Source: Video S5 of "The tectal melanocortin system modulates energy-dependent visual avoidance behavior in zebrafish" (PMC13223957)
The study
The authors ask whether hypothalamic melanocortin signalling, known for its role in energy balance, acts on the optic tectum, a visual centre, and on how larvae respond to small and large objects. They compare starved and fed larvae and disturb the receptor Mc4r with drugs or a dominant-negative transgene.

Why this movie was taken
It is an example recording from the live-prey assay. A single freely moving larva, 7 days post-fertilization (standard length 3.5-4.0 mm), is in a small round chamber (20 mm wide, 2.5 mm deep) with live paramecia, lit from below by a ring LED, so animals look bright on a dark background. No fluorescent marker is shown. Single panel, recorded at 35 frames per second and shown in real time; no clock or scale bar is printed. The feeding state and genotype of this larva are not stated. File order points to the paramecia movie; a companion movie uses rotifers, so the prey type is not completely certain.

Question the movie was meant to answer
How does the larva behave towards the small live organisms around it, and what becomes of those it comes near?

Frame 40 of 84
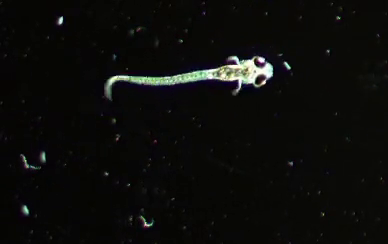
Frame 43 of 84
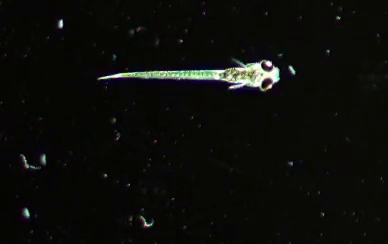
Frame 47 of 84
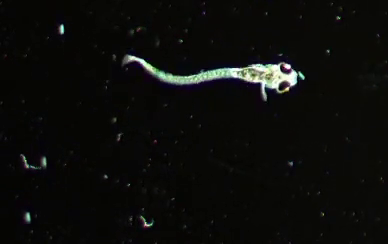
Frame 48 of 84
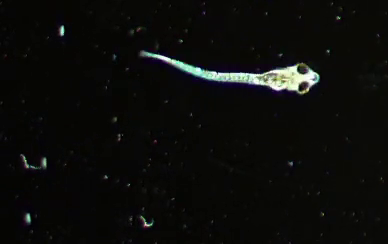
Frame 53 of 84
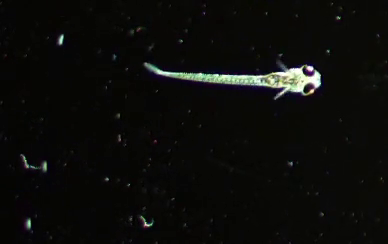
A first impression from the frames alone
The capture appears to slip, then succeed: prey stays at the lips after the lunge and vanishes as the head recoils. Seen: in frame 48 the snout projects and the rod is gone. Around frames 49-51 a small bright body about half the length of the paramecium lies at the lips, and frame 50 shows it ahead of the snout. By frame 52 it is gone and the snout is blunt. It disappears while the head is not advancing, so ramming alone does not explain the loss. Inference: partial engulfment, leakage as the mouth closes, then a second suction within about 100 ms. A rescue suction that fast would be close to the limit for visual feedback, so it could be part of a pre-set or touch-triggered jaw sequence. Alternatives are a protruded jaw, or prey slipping under the head.

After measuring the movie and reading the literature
Prey-like body shows at lips after strike
In one filmed strike by a baby zebrafish, a shortened bright body that is probably the prey lies at the lips for three video frames after the lunge and then vanishes, but the video is too slow to show whether the fish made a second gulp.

In one strike by one fish, a body that is probably the prey shows at the lips after the lunge. A second gulp could not be tested: that needs fast side views, and the one test available, a second tapering of the snout, did not show it.

A 7-day-old zebrafish larva lunges about 0.4 mm at a paramecium in one frame interval (frames 47-48). The snout projects and the prey can no longer be separated from it. In the next three frames a bright body lies at the lips. In frame 50 it is as wide as the paramecium, about 60% as long, with about 60% of its light, and is almost separated from the snout, although one row of pixels still bridges them. In frame 52 it is gone and the snout is blunt.

The body is most likely the prey. It keeps its place in the water to about one pixel while the head rocks by about three, which an attached jaw would not do. Swimming alone would have left the prey some 14 pixels behind, so the fish carried or pushed it there (inference). Colour does not settle the identity, and prey inside the mouth is never seen, so leakage out of the mouth is inferred.

The first reader said that it vanishes while the head is not advancing. Between the last two frames the head does move back 1.35 pixels, but just before it rocked forward 2.4. The body still projected 3-4 pixels in frame 51, so ramming alone is a poor account; suction is plausible, yet movement between frames is unseen. One slow intake of prey held across the lips is a strong rival. Loss beneath the head is less likely, since no paramecium-sized object appears in about 0.9 s, but the search cannot see over the fish or very small fragments. A pre-set or touch-driven jaw sequence is untested.

The only other strike examined, on a rotifer, shows no such body: the snout is clear one frame later. So the count is one of two strikes.

The paper calls the movie "paramecia uptake" and counts captures by eye. Figure 4 and the supplement text give no strike detail. The nearest paper opened describes prey entering and leaving larval mouths as a failure, and cites reverse flow at mouth closure in zebrafish of this size. Rapid repeat strikes are described in a juvenile in the dark, and spitting with rehunting in cichlids. What remains new is small: one probable slip followed by capture in one zebrafish strike.

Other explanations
Estimates; these overlap with the main account and with one another, so they do not sum to 1.
1. Single slow ingestion, prey caught across the lips and folded in, never released (35%). For: half-length body; bridging row in f50; no second taper shown; paramecia are described as streamlining into the mouth (PMC3281131). Against: near-complete dark gap in f50; body stays put while the head rocks.
2. Ram engulfment during the forward rock into f51 (15% as main cause). For: 2.4 px advance, and motion between frames is unseen. Against: body still projects 3-4 px in f51 and the head is further back in f52.
3. Prey slips under the head or is lost (20%). For: top view only; the search cannot see over the fish or below 8 px. Against: nothing paramecium-sized emerges in about 0.9 s with the fish nearly still.
4. Protruded jaw (7%). For: f48 has a projecting snout. Against: 3.5 x 6 px spot with a dark gap in f50, and its position ahead of the eyes changes 13.6, 16.8, 14.7 px as the head moves. Its sideways offset is only 0.7-2.6 px in image coordinates, so that is weak evidence.
5. Debris, compression or frame-order artefact (under 3%): three consecutive frames, steady tracks of other paramecia.

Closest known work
Nearest: PMC7240303 (opened, passages): sea-bream larvae show 'in-and-out' events, prey entering the mouth and expelled as it closes; it cites reverse flow at mouth closure in 3.5-4 mm zebrafish larvae (Pekkan 2016, not opened). Same: larval size, prey ahead of the mouth after the strike. Differs: those events are failures and entry was seen; here entry is not seen and the prey is probably taken within about 115 ms. Left as new: one probable slip followed by capture in one zebrafish strike.
PMC3281131 (opened, passages): 7 dpf strikes combine ram and suction, paramecium streamlined into the mouth, then pectoral-fin braking. Differs: no prey at the lips afterwards in the passages read.
PMC3675323 (opened, passages): larval failures are misses or aborts; a 39 dpf juvenile in the dark strikes at 856, 900 and 968 ms, the third successful. Differs: age, prey, full misses.
PMC12237402 (opened, passages): cichlids spit and rehunt prey, said not to be present in zebrafish. Differs: species and a new hunt.
PMC7561354, PMC9928868, PMC3650304 (opened, passages): no within-strike slip in the passages read.

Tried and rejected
Snout width profile as a test of a second gape in f51: did not show one, because the body adds to the profile, blunt frames vary from 0 to 10 px at +14, and the profile also changed after the rotifer strike, perhaps with head pitch. Automatic snout-tip distance was distorted where prey merged with the snout (f47, f49-51). Centroids of the body were biased by the fixed box edge, so far edge and subtraction residual were used. The speck tracker lost its target before f50, so frame order was checked with other paramecia. That speck is not the prey: it is already visible ahead of the fish in f47. Colour did not separate prey from snout rim. Automatic prey axes for f42-46 in a check merged with the head and were discarded.

